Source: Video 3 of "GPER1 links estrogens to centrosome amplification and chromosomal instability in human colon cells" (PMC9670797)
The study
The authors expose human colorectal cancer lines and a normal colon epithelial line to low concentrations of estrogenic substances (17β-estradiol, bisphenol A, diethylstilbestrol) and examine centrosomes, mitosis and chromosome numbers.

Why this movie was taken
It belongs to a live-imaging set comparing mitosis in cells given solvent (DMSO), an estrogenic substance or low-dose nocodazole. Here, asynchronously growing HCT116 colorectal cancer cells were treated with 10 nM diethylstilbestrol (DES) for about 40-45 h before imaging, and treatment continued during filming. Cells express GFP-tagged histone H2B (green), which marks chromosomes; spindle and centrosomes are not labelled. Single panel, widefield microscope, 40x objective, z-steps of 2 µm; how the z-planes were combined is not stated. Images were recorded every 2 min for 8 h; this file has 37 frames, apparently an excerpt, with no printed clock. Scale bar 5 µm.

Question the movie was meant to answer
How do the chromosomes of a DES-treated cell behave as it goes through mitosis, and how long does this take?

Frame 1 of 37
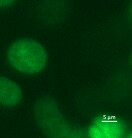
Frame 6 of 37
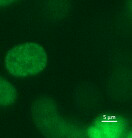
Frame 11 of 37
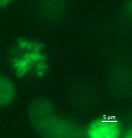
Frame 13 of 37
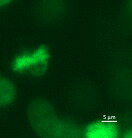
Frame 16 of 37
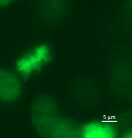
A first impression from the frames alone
Three-armed prometaphase that resolves into a bipolar division. Seen: about 120° apart, three chromatin arms meet at a filled centre with three chromatin-poor pockets between them, clearest in frame 9. By frame 13 one plate dominates, and frame 21 shows two similar sister sets. Established: microtubule asters keep chromosomes out of the space around poles, and multipolar spindles in cancer cells can cluster into bipolar ones. Inference: three spindle poles were briefly active and two then joined. A tilted bipolar spindle or chromatin-poor nucleolar spaces left over from the nucleus could mimic this. The Y is already breaking up in frame 10, so the cleanest evidence spans only about 2-4 min.

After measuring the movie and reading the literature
Brief three-armed chromosome figure, starred by the authors
In one diethylstilbestrol-treated colon cancer cell the chromosomes form a Y for two to four minutes after the nucleus opens and the cell then divides in two, a cell the authors themselves starred as showing transient multipolarity.

The three-armed figure is real, in one cell and two frames. As the nucleus of this DES-treated cell opens, evenly spread chromatin (frames 1-6) pulls into three arms meeting at a filled centre (frames 8-9). In frame 9 the arms lie at 75, 215 and 340 degrees, an uneven Y. With noise added and the centre shifted by up to two pixels, three arms remain in 23 of 25 trials for frame 9 and 19-20 of 25 for frame 8, but in none for frames 10-19. The signal is unsaturated and steady. One plate with stragglers follows, then two sets of nearly equal H2B signal.

None of the five other movies, 0 of 48 frames, shows an equally clear Y. That does not show multipolarity is absent there: the measure also misses two BPA cells that the authors call transiently multipolar, and only one DMSO cell is available.

How many poles this cell had is untested, because none is labelled. A temporary third pole remains the likeliest cause, about 65%. The pockets arise at envelope breakdown, one lies within 20 degrees of a later pole, and the other two lie either side of the second. Against this, the upper-right pocket is shallow, and large centring errors lose the third arm. Frame 8's three-fold strength overlaps extremes seen elsewhere once the centre is shifted. A tilted bipolar spindle is not excluded: ordinary HeLa cells pass through a rosette when the centrosome axis lies outside the nucleus. Merging of poles, extra centrosomes and a role for DES are inference for this cell.

The source paper already reports it. Figure 4A, row 2, is this cell, and its t4 panel, frame 9, carries the star for multipolar arrangement. The Video 3 legend says so too. Figure S4D counts such figures at about 23% with DES, 7% with DMSO and 10% with nocodazole, which goes against the first reader's 'equal frequency' refuter. In fixed cells with stained poles the contrast is smaller, about 16% against 9-10% (Figure 4C), a reason not to equate H2B shape with pole number. The Discussion offers coalescence as a hypothesis. Multipolar prometaphases and pole coalescence in colorectal lines, HCT116 included, were described in 2009 (PMC2719800).

The observation stands; the interpretation is plausible, unproven and the authors' own. Nothing of substance is new.

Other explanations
1. Tilted or still-separating bipolar spindle with chromosomes draped around it (rosette type), about 25%. For: PMC5832872 finds rosettes in ordinary HeLa cells when the centrosome axis lies outside the nucleus, with the two alignment routes at 86/190 and 104/190, and centrosomes separated in z; off-plate chromosomes also occur in other movies here. Against: the DMSO ring does not give three arms (0 of 25 trials in each of 8 frames), but that is one cell. Not excluded.
2. Nucleolar spaces or nuclear folds, about 7%. For: pockets begin within the old nuclear outline in frame 8. Against: no three-fold pattern in frames 1-6 (F3 0.00-0.02; min/max 0.73-0.84), then contrast deepens to 0.41 and 0.29.
3. Imaging artefact, about 3%. Against: survives noise and small centre shifts; signal steady and unsaturated.
4. DES as the cause of this one event: untestable in one cell. The paper's DMSO cells show about 7%.

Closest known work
Nearest: PMC9670797 (opened; source): same cell, same frame and same reading, with population counts. Differs: does not describe arm number or spacing and does not film poles.
PMC2719800 (opened): HT-29, SW620 and HCT116; multipolar prometaphases, mostly tripolar or tetrapolar, rarely persist into anaphase, and spindle pole coalescence is proposed. Same process; no estrogens; more frequent in the CIN lines than in HCT116.
PMC5832872 (opened): prometaphase rosette in HeLa cells, a bipolar rival.
PMC6687892 and PMC6422193 (not opened; abstracts): transient multipolar spindles through centriole disengagement, and clustering of extra centrosomes.
Left as new: only the measured arm angles and the 2-frame duration, which change no conclusion.

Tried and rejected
Nucleolar origin: no three-fold pattern in frames 1-6. Noise and small centre error: arms survive. A strict 120 deg Y: not met, 140/125/95. Equal Y in the other movies: 0 of 48 frames. The three-arm measure as a general multipolarity detector: rejected, it misses the authors' own V2 and V6. Unequal sister sets: within about 6%, too coarse to see one missing chromosome. First profile with the centre 5 px too low mostly gave two peaks.

